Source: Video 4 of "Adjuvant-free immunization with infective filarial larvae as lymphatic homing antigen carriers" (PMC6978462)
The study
The authors chemically label living infective third-stage (L3) larvae of the parasitic filarial nematode Litomosoides sigmodontis with amine-reactive fluorescent dyes or biotin, put them into mouse skin, and test whether such larvae could serve as carriers of a foreign protein (chicken ovalbumin) for immunization.

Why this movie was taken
It is part of the basic description of how dye-labelled larvae behave in living tissue. Larvae labelled with FITC (green; it binds amino groups of the worm's own proteins, so the dye marks the larva itself) were injected into the dermis of a mouse ear and imaged through the intact skin. Single panel, green fluorescence only; no host structure is said to be stained. The paper does not identify the other green areas in the field. Probably a fluorescence stereomicroscope, with the mouse under isoflurane. One frame every 0.2 s, 41 frames, about 8 s in all. No clock or scale bar is visible in the frames, and the scale is not given.

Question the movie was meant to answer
What do labelled larvae do in the dermis after injection; do they move or change shape or position, and if so how?

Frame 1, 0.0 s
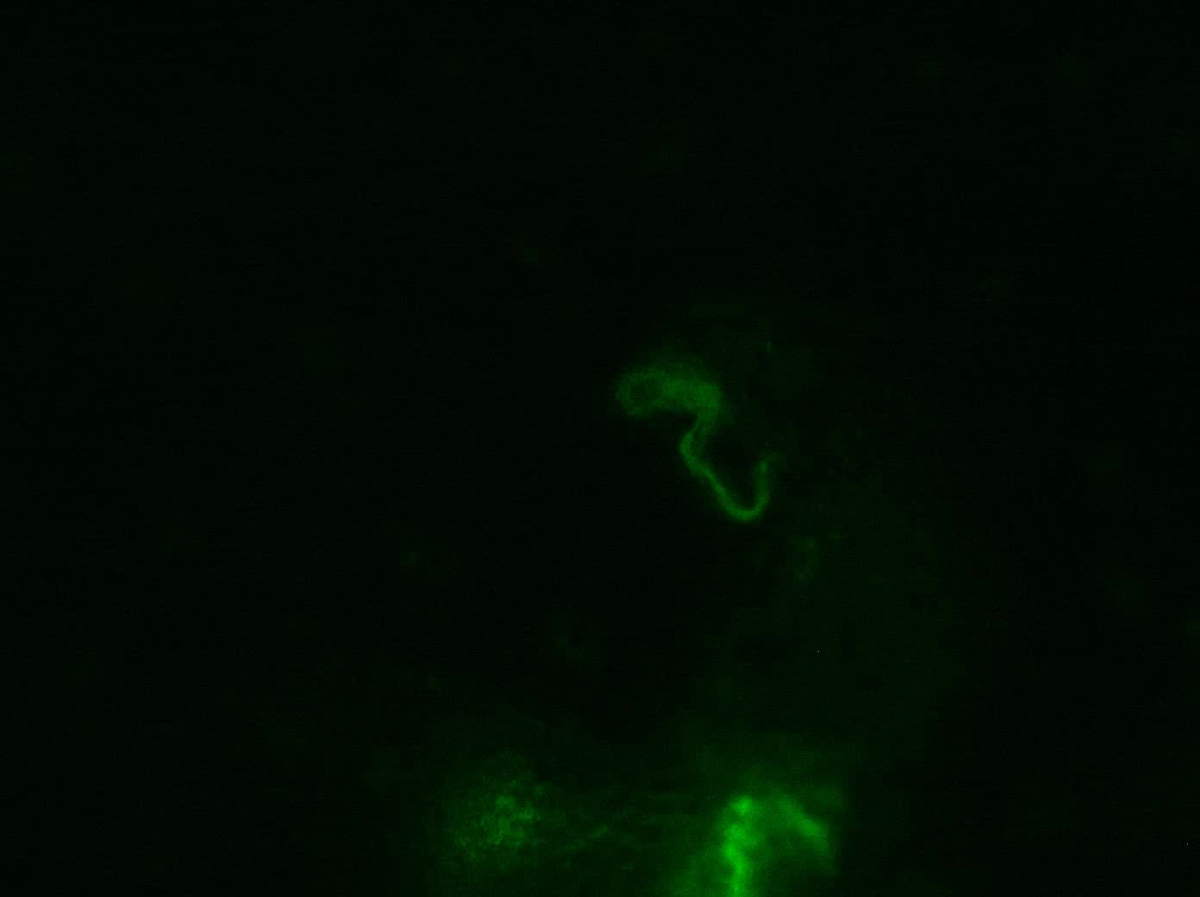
The system is a parasite inside its host's skin: a living infective L3 of *Litomosoides sigmodontis* in the dermis of a mouse ear. In natural infections a mite delivers these larvae to the skin, and they then travel, largely through lymphatics, toward the pleural cavity, so motility is central to infection. A nematode has only longitudinal body-wall muscles, working against pressurized body fluid and an elastic, collagen-rich cuticle. Shortening one side while the other relaxes bends the body, and such bends become progress only if they push against something. In earlier work most larvae injected into ear skin stayed in the injection pocket, and without matrix around them they could not propel themselves directionally (PMC6603047); whether this larva lies in a pocket or in intact matrix cannot be seen. FITC is bound covalently to the worm's own amines. Small dyes of this kind label internal structures as well as cuticle, so the signal traces the whole body, not only its surface. The movie tests whether a labelled larva still bends or travels after injection.

At this moment the larva is strongly bent: one end curves into a hook, a slender middle stretch has a kink, and the other end is folded or looped into a broad, hazy mass, probably because overlapping body lies deeper in scattering tissue. This posture fits active muscle, but one frame cannot exclude a passively coiled worm, and head and tail cannot be told apart. The brighter areas nearby are unidentified; leaked dye, other larvae or skin autofluorescence are possible.

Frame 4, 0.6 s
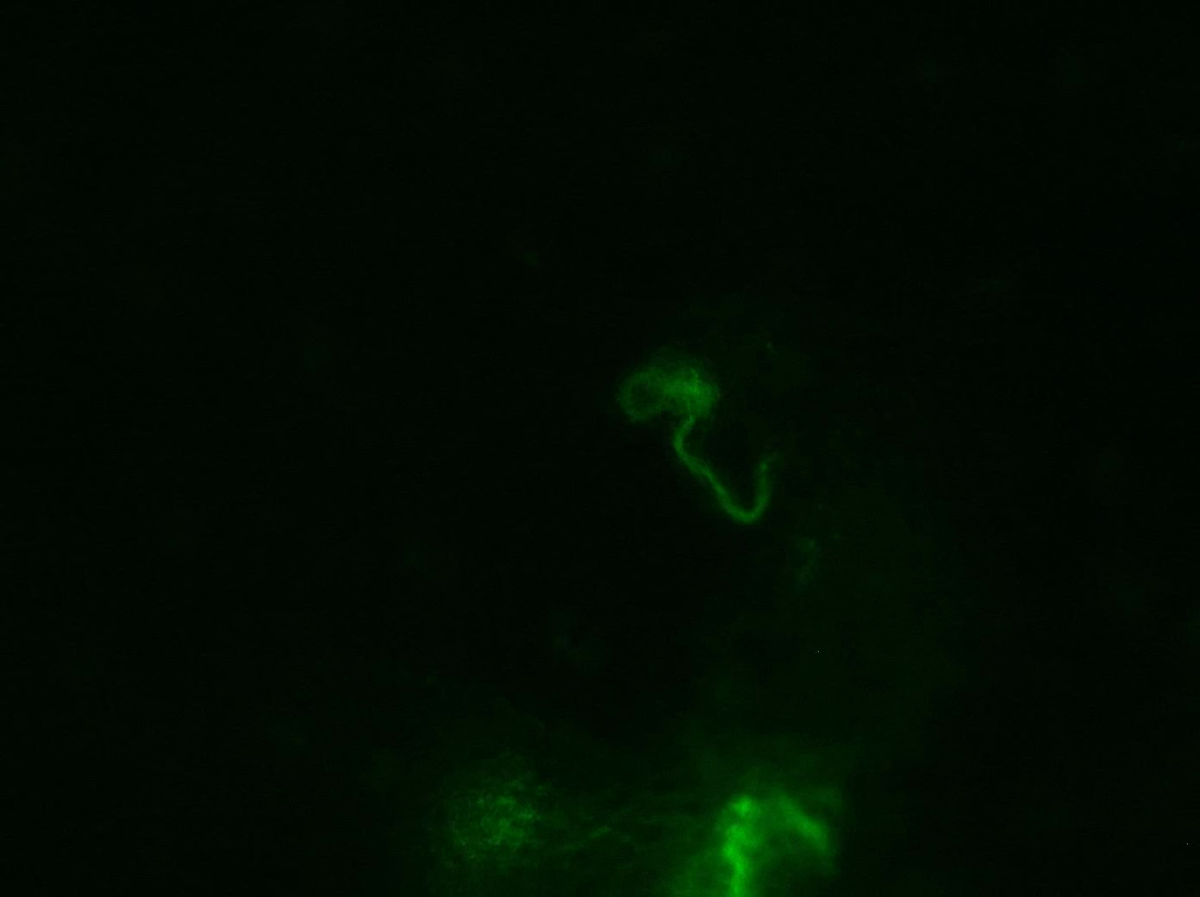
The larva is alive and actively bending: within 0.6 s its folded end and the adjoining slender stretch change shape, while the unidentified bright areas around it stay in place. Breathing or pulse in the host would probably carry the neighbouring tissue along too, so this local change argues against the passively coiled worm left open earlier.

The loop in the folded end opens slightly, the hazy body beside it rearranges, and the bend where the slender stretch emerges shifts sideways and becomes more distinct. Body-wall muscle is probably shortening on one side there while the opposite side lengthens; some of the sharpening may simply be body moving into better focus.

The hook at the other end nearly keeps its form and its tip stays put, with only a slight shift at its curve. Activity is therefore unequal along the body, perhaps because dermal matrix holds the hook or its muscle tone is steady. The larva has reshaped itself but has not visibly travelled.

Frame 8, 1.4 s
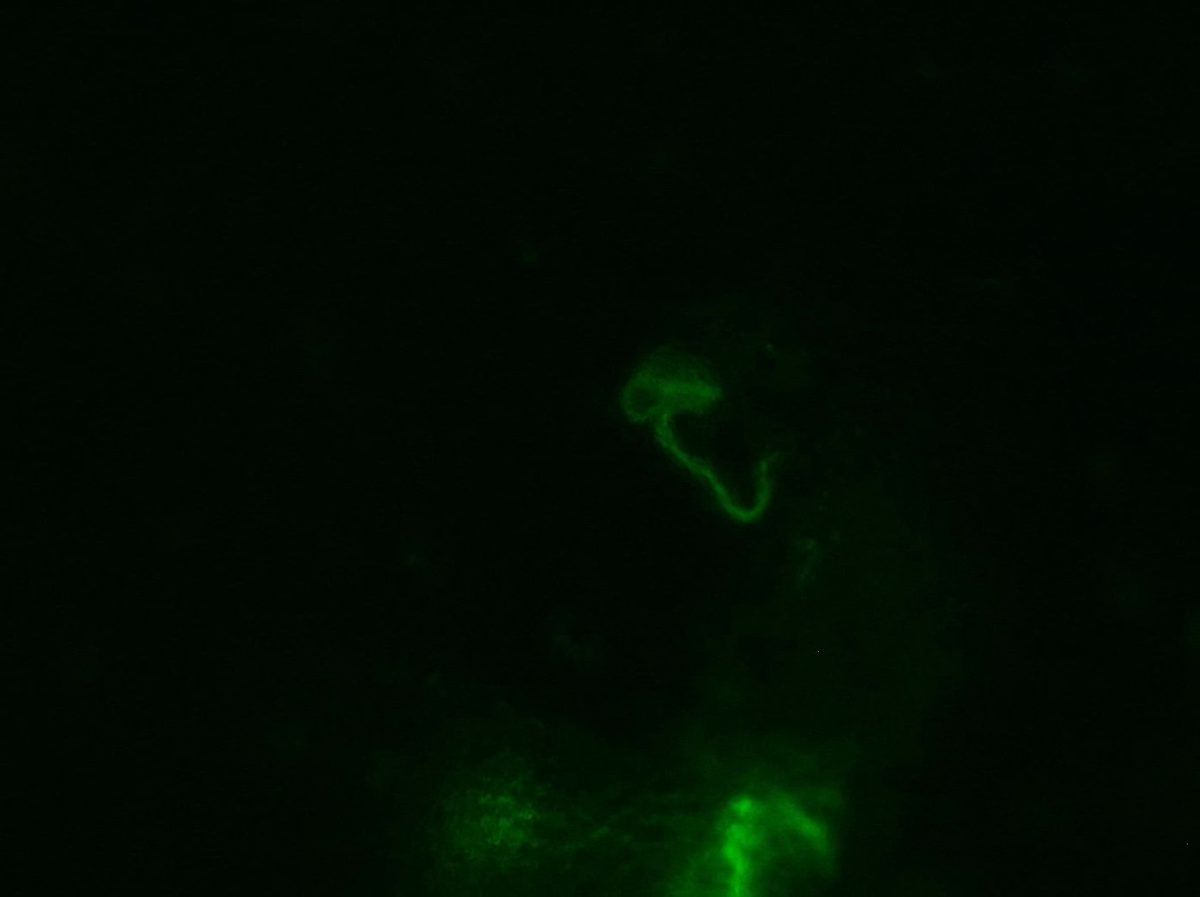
The larva keeps bending at its folded end, and the motion now has a consistent direction: over 0.8 s the slender stretch swings toward the loop at its point of emergence, by roughly two body widths, and its sharp kink opens into a gentler arc. Meanwhile the loop narrows slightly, reversing its opening earlier, and the hazy body beside it gathers into a straighter band.

Muscle that had been holding the kink has probably relaxed while its opposite side shortened. In *Ascaris* and *C. elegans*, excitatory cholinergic and inhibitory GABA motor neurons coordinate such alternation; a similar circuit is likely here. The still hook serves as a landmark: counted along the body from it, the outermost point of the kink lies about two body widths farther away than at 0.6 s. The bend has therefore probably passed along the body, away from the hook and into the folded part, rather than the whole stretch simply sweeping sideways. Distances seen in projection can mislead if the body also tilts, so this remains an inference.

The lower stretch and hook hold their shape and place, so the bending remains regional and yields no net travel. Whether matrix or steady muscle tone holds that end is still open.

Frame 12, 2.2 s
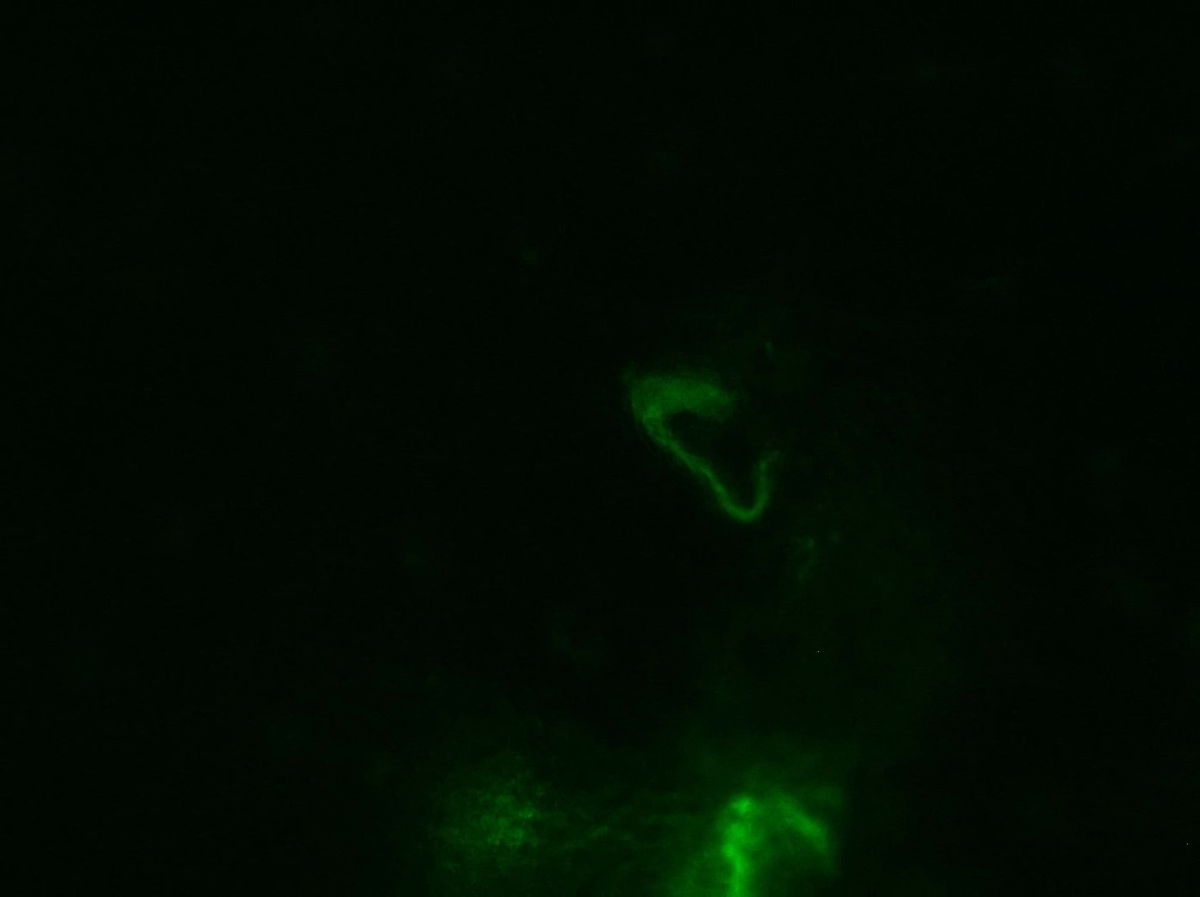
The larva carries its bend on until the loop at the folded end disappears, leaving a simpler hairpin: the slender stretch now runs into the broad hazy band through one sharp turn. The slender stretch keeps swinging the same way as before, crossing the loop's opening, which fills in by about 1.8 s and is gone by 2.0 s; after that, change is smaller. Over the same period the haze above the band shrinks and the band's far end extends by about a body width.

Probably a coordinated shift in body-wall muscle contraction is unwinding the coil, with the stiff, pressurized body helping to straighten it. The loop could instead have tilted or closed up in depth, so that its strands overlap in this view; the persistent blur makes that hard to exclude.

The hook and lower stretch still barely move, so the larva redistributes its bends around a steady part of its body without net travel.

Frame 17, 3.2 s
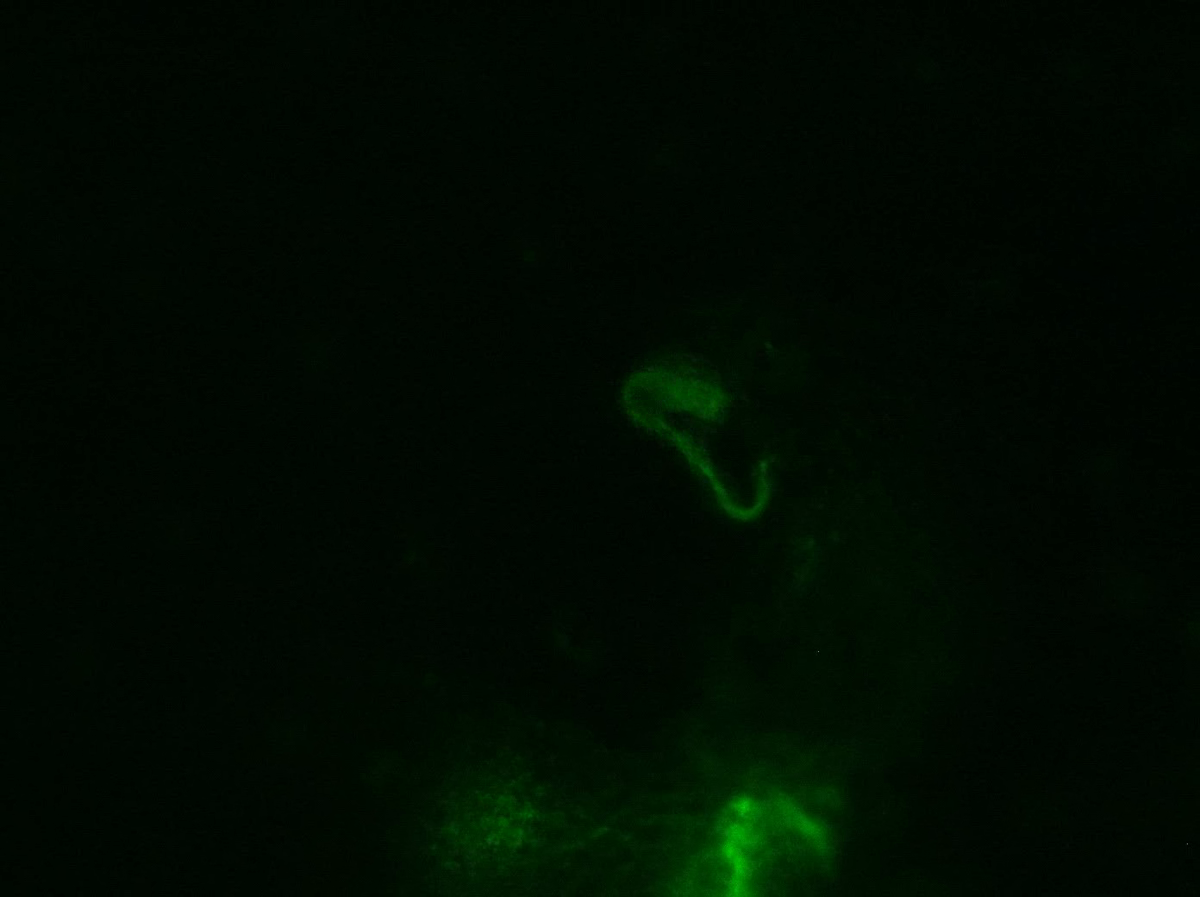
The larva spreads its sharp turn into a broad arch, so the active bend now involves a longer stretch of body. Little changes until about 2.4 s; the corner then draws inward by about half a body width at 2.6 s, rounds, and bulges outward again by 3.0–3.2 s, with a dim space inside the arch. From 2.8 s the slender stretch also starts to swing back toward the hook tip, by more than a body width midway along it, undoing part of its earlier swing toward the loop. At the same time the band's far end tips toward the hook and draws back slightly, and haze returns above it.

Muscle tension is probably being redistributed, relaxing on the inside of the tight turn while bending spreads to neighbouring segments; the elastic cuticle and internal pressure would favour this gentler curve. The reopened space and returning haze weaken my earlier reading that the coil had unwound: its strands may simply have overlapped in depth, and tilting could contribute to this change too.

The hook's curve stays in place while its faint tip becomes harder to see, perhaps by leaving focus. The larva is still reshaping itself without net travel.

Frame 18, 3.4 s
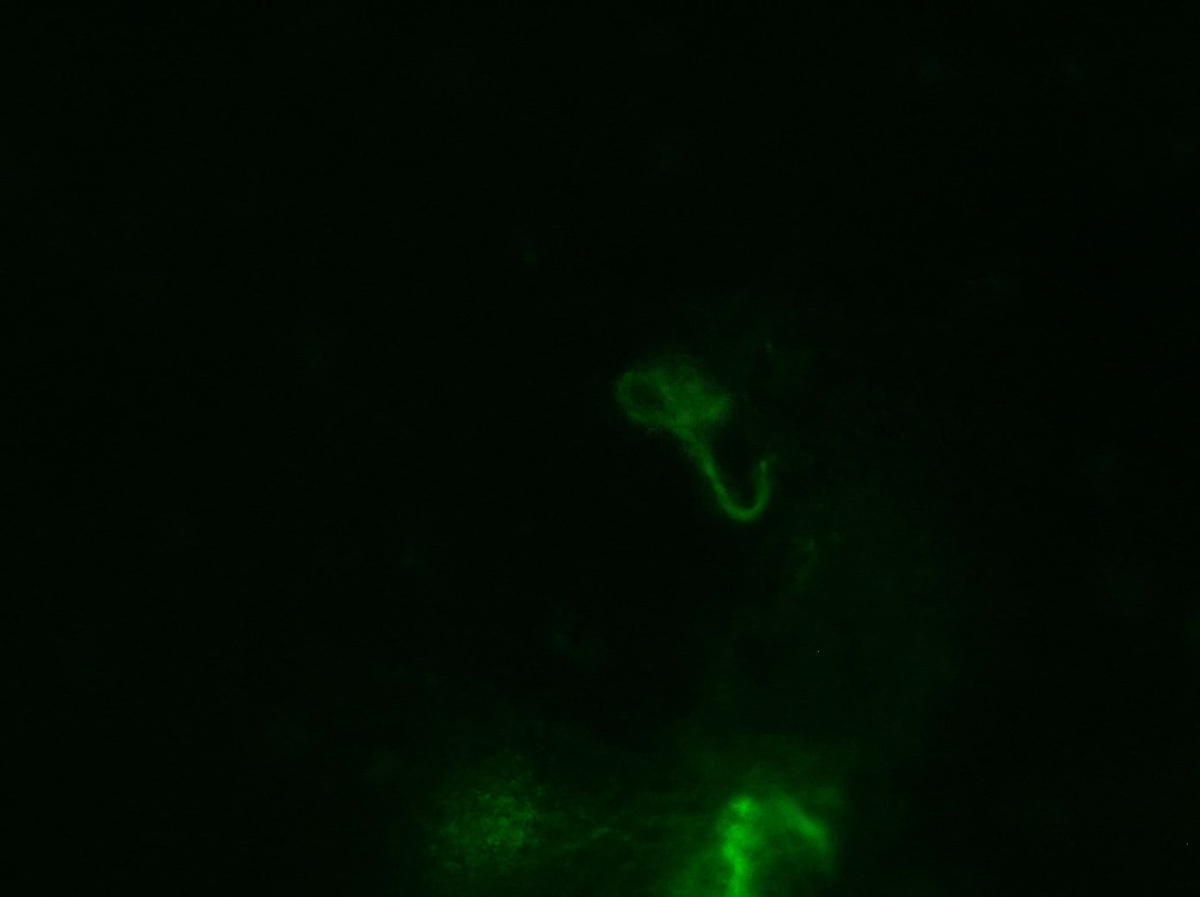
The larva snaps its broad arch back into a closed loop within a single 0.2 s interval, much faster than the arch had spread. The slender stretch next to the arch swings across to meet the hazy band, so the dim space between them is covered. A rounder opening now lies inside the outer turn, which bulges slightly further out.

So quick a change probably reflects a burst of body-wall muscle shortening on the inside of the turn, against the elastic cuticle and internal pressure, rather than passive recoil, which would tend to open a bend. The body appears to cross itself, so the coil probably extends in depth, and some tilting may add to the apparent closure.

The loop's return shows that its earlier loss was not lasting unwinding: the larva repeatedly coils and loosens this region. The hook and its tip stay in place, so even this rapid stroke produces no visible travel.

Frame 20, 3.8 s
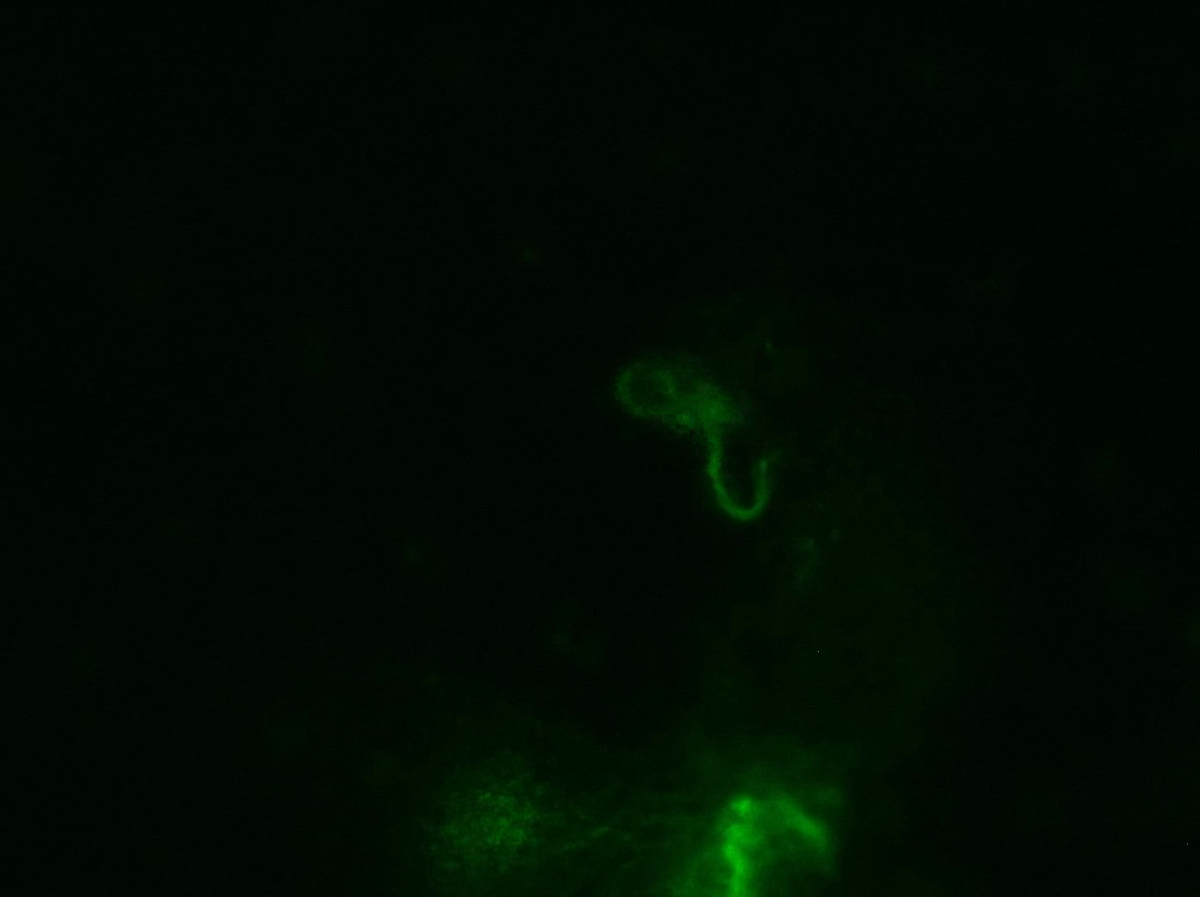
The larva carries the same stroke further: the slender stretch, which had just begun to snap across toward the hook tip, keeps swinging that way, shifting where it emerges from the hazy body by about two body widths over 0.4 s. The sweep continues through both intervals at nearly the pace of the snap, so the two probably belong to one movement. The stretch pivots just above the hook and ends nearly upright, extending the hook's concave curve, then turns sharply the other way into the coil, so the body forms an S.

Muscle on the hook-facing side has probably shortened while the opposite side relaxed, the alternation of dorsal and ventral muscle that produces undulation in other nematodes. The coil's opening widens and its haze thins as the strands spread apart, perhaps pulled by this swing; tilting could contribute.

The pivot lies close to the still hook, so bending now reaches the lower stretch that had seemed quiet. The outer turn and hook tip hardly move: the larva sweeps its middle between them without visible travel.

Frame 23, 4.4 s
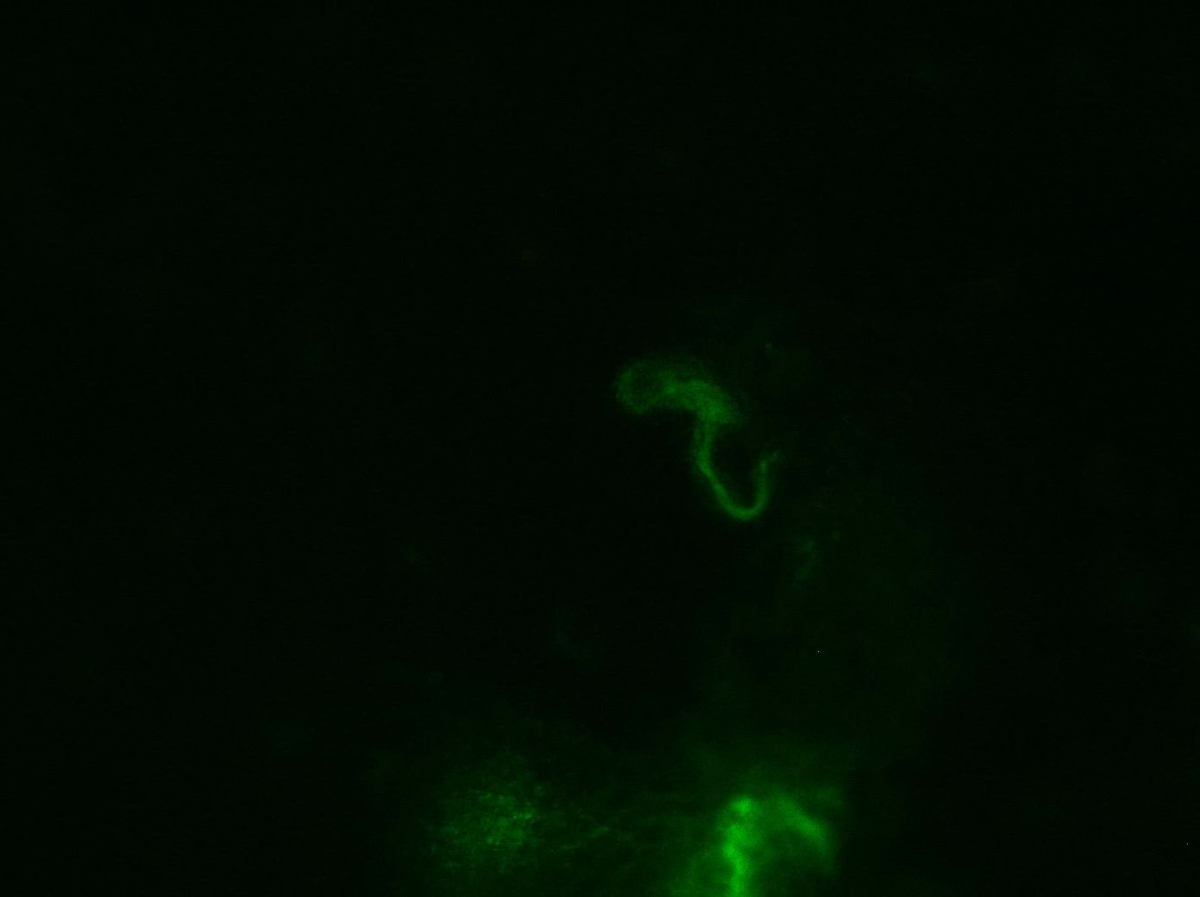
The larva reverses its stroke, and a new bend takes shape just above the hook. The slender stretch bows away from the hook tip by about a body width, with nearly half of that shift already present at 4.0 s and most of it by 4.2 s; the bend's outermost point lies about a body width farther from the hook by 4.4 s. Over the same intervals the coil's lower strand lifts into the hazy band and narrows the opening. The band now arches over, and the hook's near limb straightens up to the new kink above it.

Muscle on the side facing the hook tip has probably relaxed while the opposite alternation begins. Because coil and stretch start to change together, the order gives no sign of a bend handed from coil to hook; the small shift of the bend is away from the hook. In *C. elegans*, bends run from head to tail in forward movement and from tail to head in reverse (PMC5780044), and motor neurons that sense bending are thought to help pass them on; whether this larva does the same is a guess. The coil's shift could also push the stretch mechanically or reflect tilting.

The hook's curve and tip still hold their place as its near limb leans outward. The coil's outer turn also stays put, so the alternating strokes still bring no visible travel.

